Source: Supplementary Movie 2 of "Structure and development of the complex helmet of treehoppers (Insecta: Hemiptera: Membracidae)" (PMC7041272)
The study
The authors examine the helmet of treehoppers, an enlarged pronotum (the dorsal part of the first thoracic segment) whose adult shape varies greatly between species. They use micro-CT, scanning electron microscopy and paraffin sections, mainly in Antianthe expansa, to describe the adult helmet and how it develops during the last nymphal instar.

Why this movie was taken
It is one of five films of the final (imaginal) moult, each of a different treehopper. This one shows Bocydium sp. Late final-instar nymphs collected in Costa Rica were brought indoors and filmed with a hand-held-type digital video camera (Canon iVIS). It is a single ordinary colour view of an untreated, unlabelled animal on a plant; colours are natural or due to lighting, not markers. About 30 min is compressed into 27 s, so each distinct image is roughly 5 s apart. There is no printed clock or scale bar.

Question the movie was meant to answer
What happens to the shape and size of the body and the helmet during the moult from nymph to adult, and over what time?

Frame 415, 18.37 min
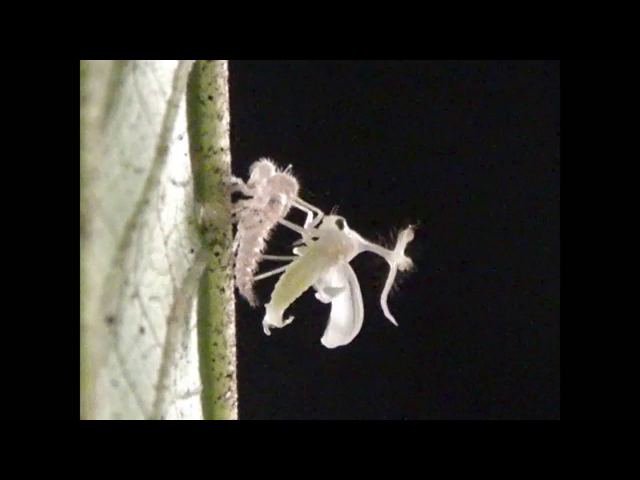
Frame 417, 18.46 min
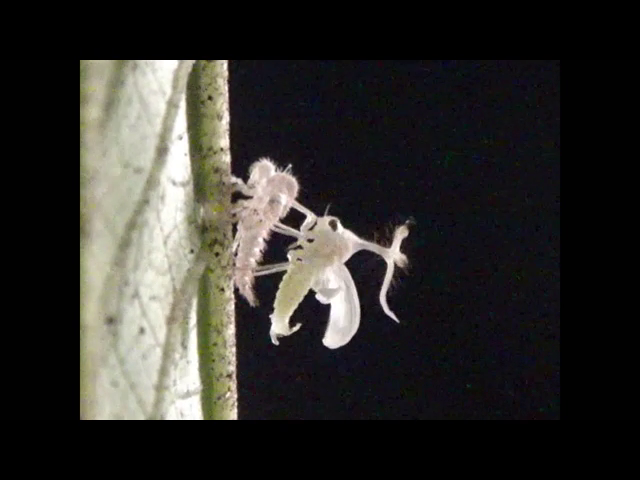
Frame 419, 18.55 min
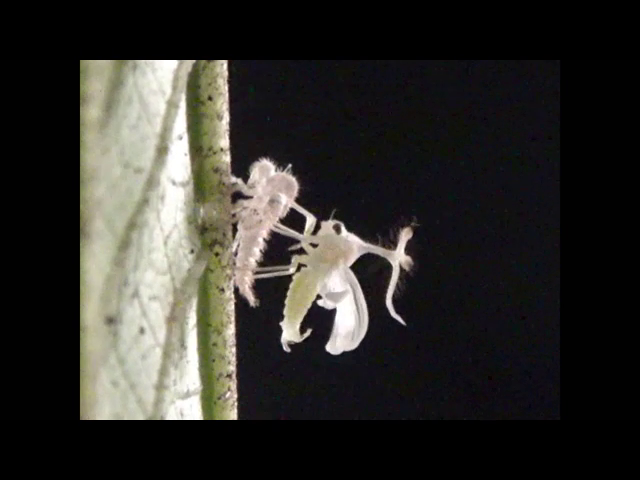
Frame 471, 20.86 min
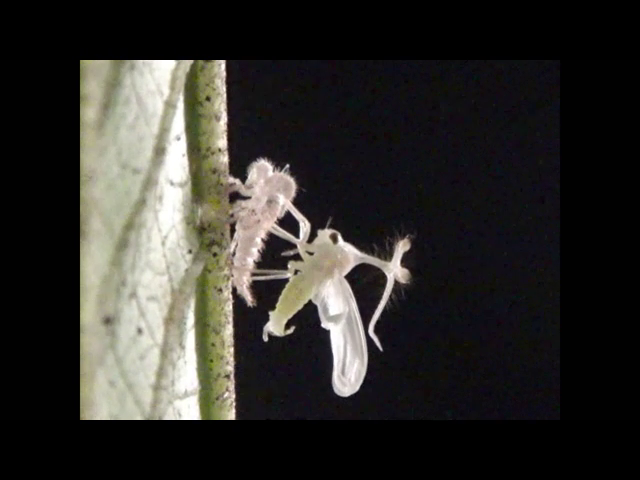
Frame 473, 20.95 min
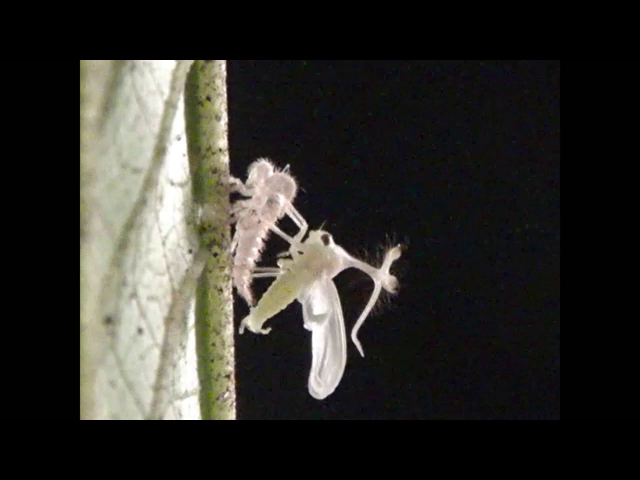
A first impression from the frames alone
Rear spine lengthens only on the base side of a persisting bend, leaving a hooked tip that does not grow. Frames: from about 19.2 to 21.6 min nearly all gain in spine length lies between the stalk and the bend. The piece beyond the bend gets no longer and becomes a shorter, sharper hook. The same localisation was noted during the earlier gain (13.8-16.15 min). Inference: cuticle may unfold from base to tip, with the bend marking the boundary between opened and still-folded cuticle. If the bend moves outward along the material, it is a moving unfolding front; if it is a fixed landmark, the base-side cuticle is simply more extensible. The movie cannot separate these, and the wing hides the tip from about 22 min.

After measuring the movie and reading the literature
Treehopper spine gains late length near its tip
In the one filmed Bocydium treehopper, the basal part of the inflating helmet's rear spine kept its length late on, and the gain in visible length came from a zone around the bend near the tip.

A test that would settle whether the late gain is real stretch or a swing of the hook, a second camera view, cannot be run on this movie. The control tried for viewing angle, the length of the helmet's front arm, varied between 30 and 38 px and so does not rule rotation out. This is one animal.

The first reader's geometry is largely right. From about 18.6 to 21.6 min the part of the rear spine between stalk and bend goes from about 44 to 62 px while the part beyond the bend goes from about 25 to 24 px. The statement that the tip does not grow is too simple: the tip piece first shrinks to about 18.5 px and then regrows, and the hook sharpens and then relaxes.

The reader thought the movie could not tell a moving boundary from a more extensible base. It can, in projection. The spine carries bumps and bristle bases that serve as natural marks. When the marks are fitted with a single stretching zone over frames 421-491, the best zone lies about 10-19 px behind the tip, and 200 of 200 resamples keep it at least 25 px from the junction. Uniform stretch and base-side stretch leave the marks uncorrelated (-0.04 each, against 0.64). The same fit recovers planted stretches of each kind. The bristle fringe also stays put while the spine lengthens. A simpler local tracker gave the same answer, but proved biased on synthetic data and is not relied on.

So the base side gains length because material near the bend joins it, not because the finished shaft stretches. During 16.9-18.6 min total length is flat while base gain and tip-piece loss nearly cancel. An older bend fades as a sharper one appears closer to the tip. In the earlier gain, 12.5-16.2 min, the stretching zone is broad and uniform stretch fits almost as well, so any move toward the tip rests on two intervals.

Among four other movies, Cladonota alone gives a similar picture, a yellow-green tip that shrinks away as the arm expands, without a landmark test. The others cannot test it.

The source passages and figures viewed describe fluid-driven extension of furrowed cuticle but no sequence along a spine. The horn and wing papers opened share the mechanism and not this localisation in the passages read. Distal localisation of the late projected gain is measured; fluid-driven base-to-tip unfolding is inferred and untested.

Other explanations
1. Hook swinging out of depth (not excluded; no second view exists). It would also put all projected gain distally and fits the dip and regrowth of the tip piece and the changing front-arm length. Against: shaft spacing is constant, so the shaft itself does not tilt; total length was similar in two postures, about 67 px at f365 and 68 px at f381; the width profile near the tip is nearly the same at f397-409 and f483-491, although at f413-423 it looks slightly compressed. Twist about the shaft axis alone does not fit the falling along-shaft part of the tip piece (inference). About 25% as main cause; as contributor likely.
2. Base-side cuticle more extensible, bend a fixed landmark: correlation -0.04 against 0.64 for the distal zone. About 5%.
3. Uniform stretch: -0.04 late; about 2% late, but close to the best fit early (0.72 vs 0.77).
4. Two-segment fit artefact: may exaggerate the bend shift, cannot create the landmark result.
5. Contact with the wing: begins about f493-497, afterwards.

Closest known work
Nearest: PMC7041272 (opened, source), same animal and movie, same general mechanism of furrowed cuticle extended by fluid; what is left as new is where along the spine the late length enters.
PMC7806817 (opened): beetle horn elongation comes mainly from the stalk, worked out from folded and unfolded forms; the passages read give no order in time.
PMC5655322 (opened): beetle horn with accordion-like stalk unfolds under pressure; no base-to-tip landmark tracking in the passages read.
PMC11634967 (opened): Drosophila wing deploys by pressure with unfolding plus stretch; a plate, not a tube.
PMC10113369 (opened): cicada wing expansion is isometric.
Not opened, abstract openings only: PMC9174728 (pronotum growth genes), PMC11883442 (shrimp tail furrows), PMC7805729 (everting robots lengthen at the tip; analogy only).

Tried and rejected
Local tracker strains: tested on synthetic data and found biased low, not used as the main evidence. Half-height edge of the bristle fringe: unstable. Width thinning as a sign of real stretch: distal 3-12%, shaft 3-6%, not decisive. Front arm as a rigid scale: varied 30-38 px, so it failed as a control for rotation. Cladonota colour map too small to read; its tip profile is usable only from f421, earlier frames found other parts. Tip after about f497: hidden by the wing.

